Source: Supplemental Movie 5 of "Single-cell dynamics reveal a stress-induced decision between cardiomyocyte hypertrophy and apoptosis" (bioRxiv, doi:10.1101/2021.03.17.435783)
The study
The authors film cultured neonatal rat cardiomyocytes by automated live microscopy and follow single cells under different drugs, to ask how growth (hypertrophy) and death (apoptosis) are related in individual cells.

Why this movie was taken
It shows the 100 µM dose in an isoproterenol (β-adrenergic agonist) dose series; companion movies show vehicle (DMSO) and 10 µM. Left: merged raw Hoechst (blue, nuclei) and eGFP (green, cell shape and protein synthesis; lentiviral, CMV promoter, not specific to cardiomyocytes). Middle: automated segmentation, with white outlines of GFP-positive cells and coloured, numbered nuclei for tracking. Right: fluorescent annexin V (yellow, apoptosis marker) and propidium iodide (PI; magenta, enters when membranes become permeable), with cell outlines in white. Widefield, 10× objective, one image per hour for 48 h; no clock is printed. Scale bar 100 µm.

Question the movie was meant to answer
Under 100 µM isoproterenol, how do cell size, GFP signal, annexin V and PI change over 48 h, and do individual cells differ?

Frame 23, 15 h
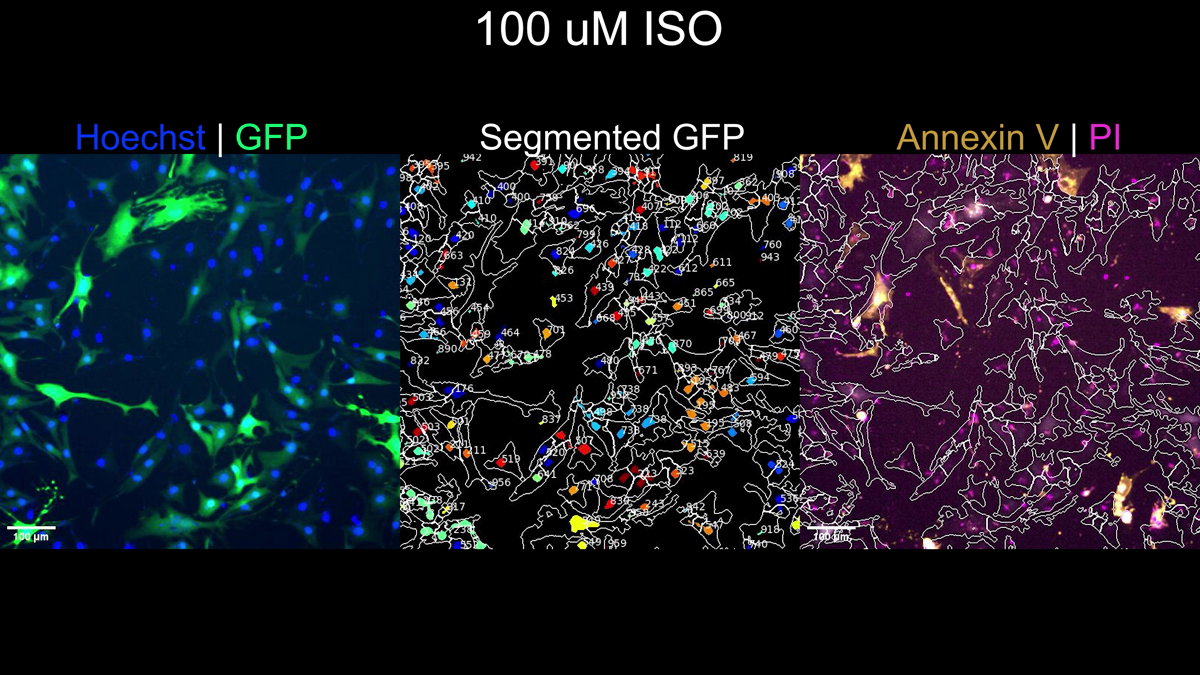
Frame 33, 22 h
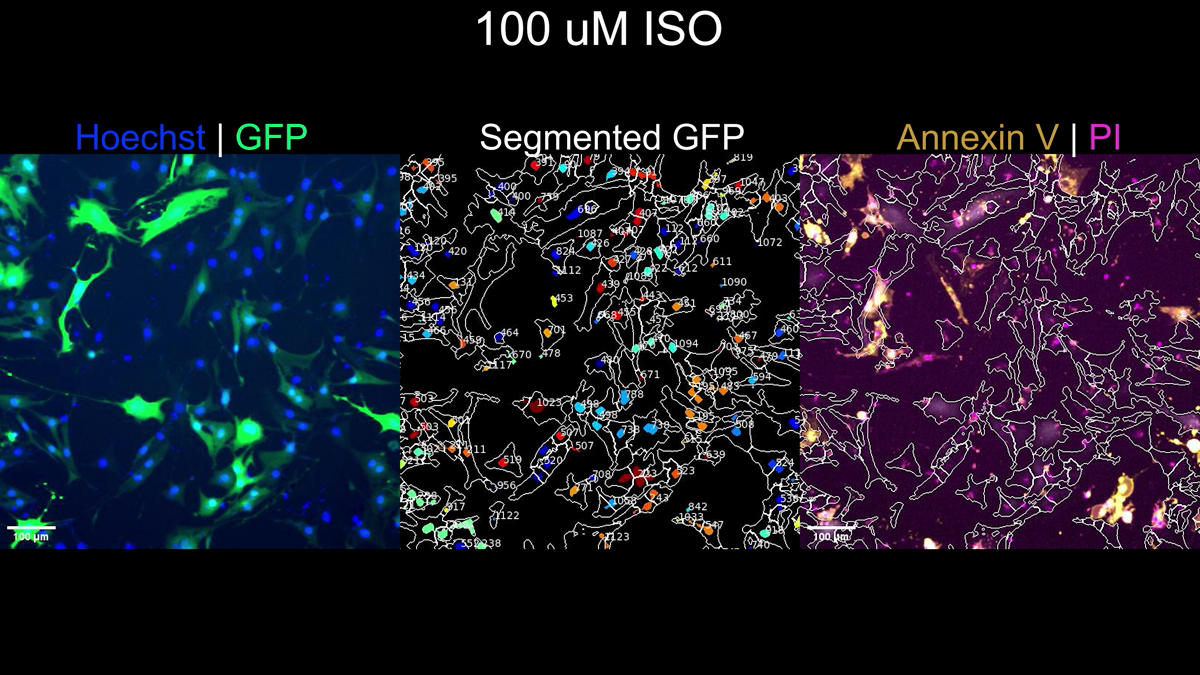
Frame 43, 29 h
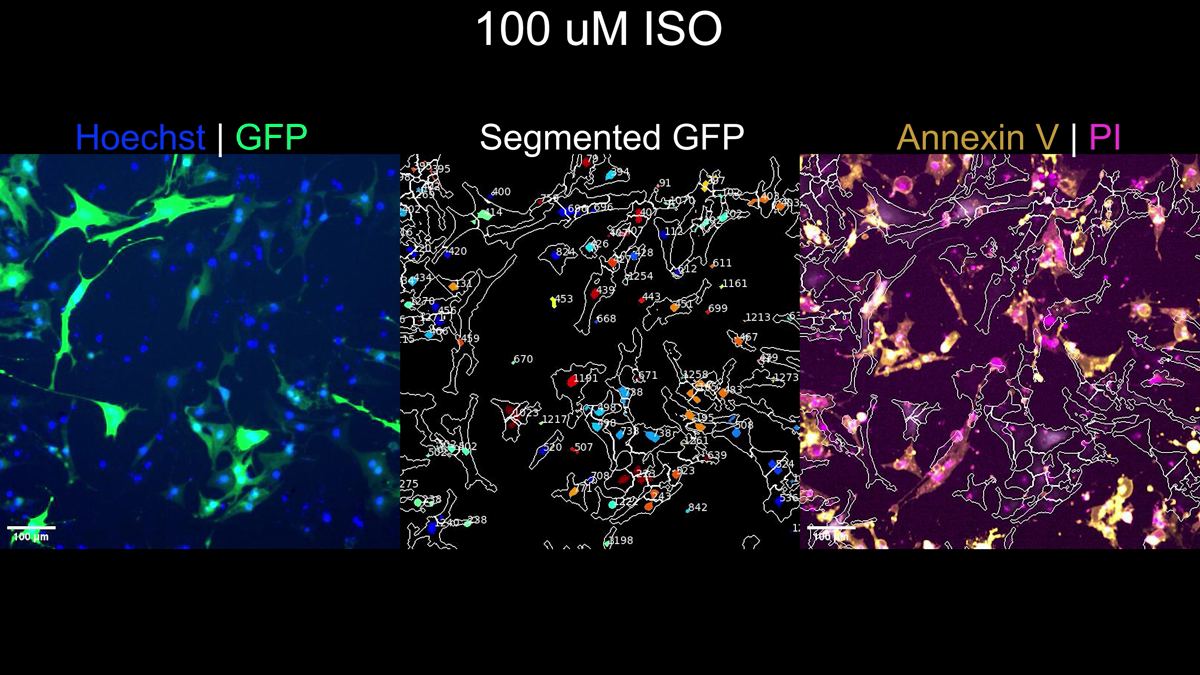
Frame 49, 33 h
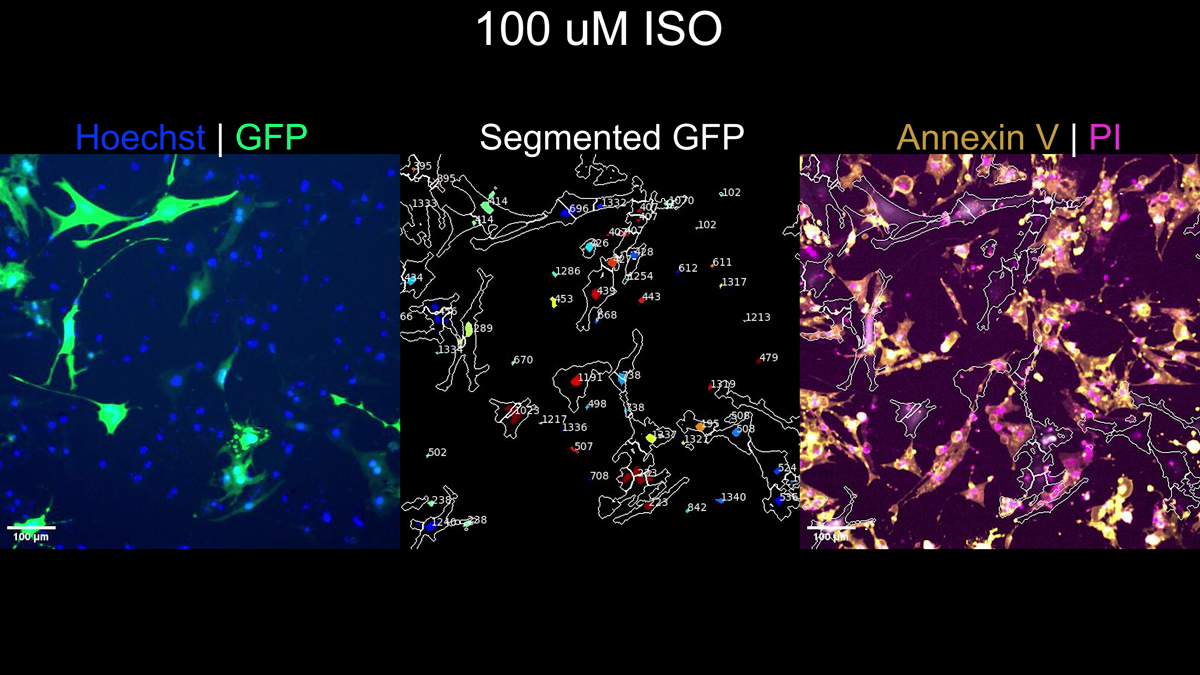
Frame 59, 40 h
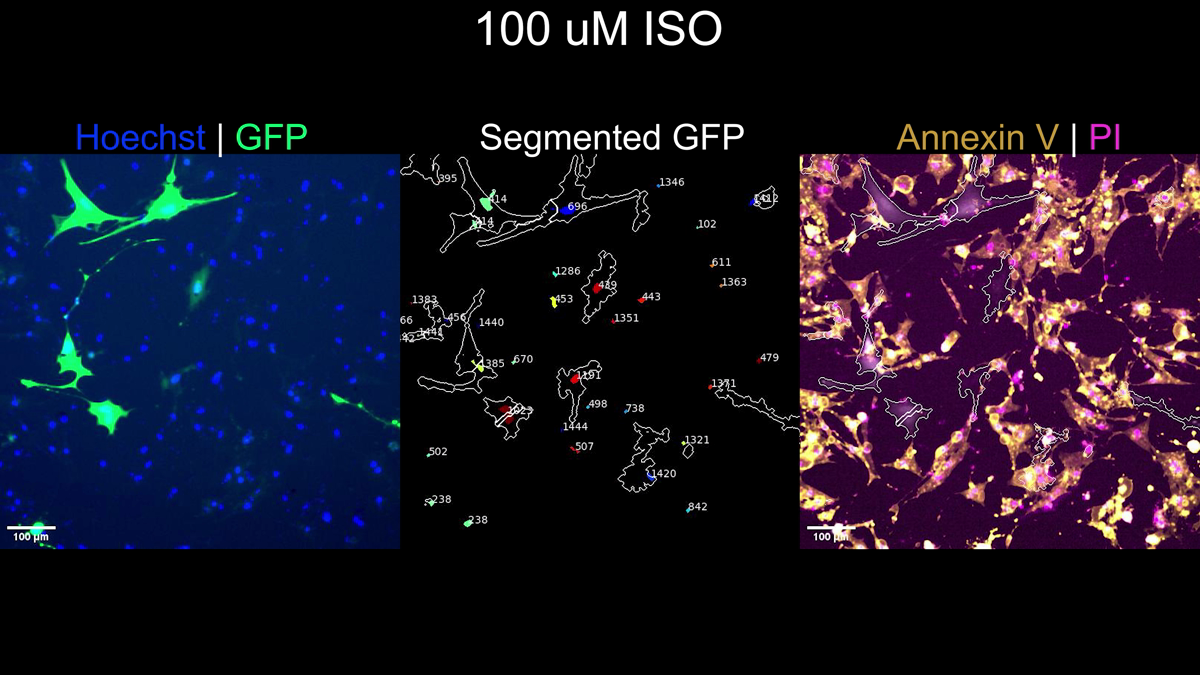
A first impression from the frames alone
Neighbouring cells fail together in local patches after more than a day of quiet. Seen: few cells die up to about 24 h, then patches of neighbours become positive within a few hours, at different times in different places. My earlier count found PI onset closer in time than chance within about 100 µm. Inference: uniform drug toxicity alone does not predict local patches. Gap-junction spread of calcium or damage, released factors, local density or shared clonal state could. Uniform exposure could still set the delay through depletion or oxidation products.

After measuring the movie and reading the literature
Nearby heart cells often die together
In one filmed field of rat heart-cell culture given a high dose of a stress drug, dying cells lying within about 80 µm of each other tended to lose their membranes in the same hourly image, but why is untested and weaker hints of the same pattern appear under other treatments.

No test here can separate communication from shared local state: that needs gap-junction block, death-pathway inhibitors, faster imaging, actinin typing and replicate wells. What follows is one field.

Heart muscle cells in culture touch one another, yet the source study treats each cell's fate as its own. In the 100 µM isoproterenol film annexin-positive area stays low for about 20 h and then climbs to 21-22%, and adjacent cells often turn positive between consecutive hourly images.

I timed death at each Hoechst nucleus and shuffled the times among dying nuclei. Of 67 late deaths, 38 share their image with another death within 80 µm, against 19 expected. At 40-80 µm, 25 of 74 pairs are same-image, three times chance; at 80-120 µm the excess is gone. It survives removal of field trend, density and GFP at 50-80 µm and appears in sudden GFP loss. So the observation holds.

Several measurements limit it. Nuclei within one cell would also agree: merging same-image nuclei under 40 µm leaves 13 of 55 pairs (2.4-fold), and merging under 60 µm leaves 6 of 41, not significant, although pairs at 60-100 µm remain 2.2-fold. A neighbour's death does not raise hazard in later hours. Staurosporine shows a 2-fold same-image excess reaching 120 µm, and PE and 10 µM isoproterenol show similar but non-significant values. Clustering looks tighter at 100 µM (bootstrap 0.96), but specificity is not shown. Touching pairs are more synchronous but also closer.

Thus the first reader's clustering is real, while the inference that uniform toxicity cannot give it is only partly supported, because uniform staurosporine gives a weaker version. Contact or short-range signalling and shared local state are about equally likely. Red often rises before annexin in my boxes, hinting at lysis, but the paper's traces show annexin-first onset in many cells.

The paper names local environment as a possibility, but I found no neighbour analysis in the text searched or in Figs 4-6 and Supplemental Figs 3-5, 7 and 8. Spread of injury between myocytes is known: calcium passes to neighbours when one is killed, and ferroptosis spreads by contact in other cells. A cardiomyocyte propagation paper could not be opened. What is left as new is modest: a measured range and timing under uniform isoproterenol, testable in the authors' existing wells.

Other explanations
1. Shared local state (clone, patches of myocytes or non-myocytes, micro-environment) without communication: about 0.35. For: similar, weaker excess under a uniform toxin, and no delayed hazard. Against: one-hour agreement is tight for shared susceptibility alone; density and GFP explain almost nothing (R2 0.16 field trend, 0.18 with both).
2. Several nuclei of one cell counted as neighbours: about 0.25 as the main source. For: the effect is strongest below 30 µm, falls on merging, and a comparable excess appears under staurosporine; the paper merges only touching nuclei. Against: 2.4x after merging under 40 µm; different-GFP pairs keep 3.2x, though nuclear GFP can differ within a large cell. My one-nucleus-per-outline test failed for lack of pairs.
3. Imaging artefact: about 0.05. Against: repeated frames removed, shuffling keeps global timing, GFP channel agrees.
Drug depletion or oxidation could set the common delay, but does not alone predict an 80 µm range.

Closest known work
Nearest opened: PMC7771078 (passages): laser killing of one cardiomyocyte raises calcium in connected myocytes, argued to pass through gap junctions; a few retract. Same: myocyte neighbours affected by a death. Differs: laser trigger, seconds, no clustered drug-induced death.
PMC11947162 (passages opened): ferroptosis spreads to touching cells, distance-dependent, clustered deaths; not seen with an apoptosis trigger. HeLa cells, induced focally.
PMC11639682 (passages opened): ferroptotic trigger waves; says bystander effects usually reach about 20 µm or 2-3 cells.
PMC13503882 (review, passages opened): cites ferroptotic spread along myofibres.
PMC10591893, Kawasaki 2023 (NOT opened, unavailable): by title, ferroptosis in cell-to-cell propagation of death from focal injury in cardiomyocytes; closest by topic.
Abstract only: PMC8122935 (gap junctions spread cardiac injury); PMC8481609, PMC10915131 (isoproterenol necroptosis in mice).
Left as new: only the measured same-hour, under-80 µm clustering during uniform isoproterenol exposure, in one field.

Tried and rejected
Delayed wave: hazard not raised 1-3 h after a neighbour's death. Density or GFP as cause: negligible. Specificity to 100 µM ISO: not established; the near/far rank lag is 0.62 (0.43-0.87) vs STS 0.90 (0.76-1.06), bootstrap 0.96, but STS in a 14-32 h window has a 2.1x same-image excess (p=0.046) and its touching outlines a ratio of 0.73-0.81. Same-cell explanation: weakened, not excluded. Contact beyond distance: not isolated. One-nucleus-per-outline test: failed, too few pairs. STS GFP loss: 23 events, too few.

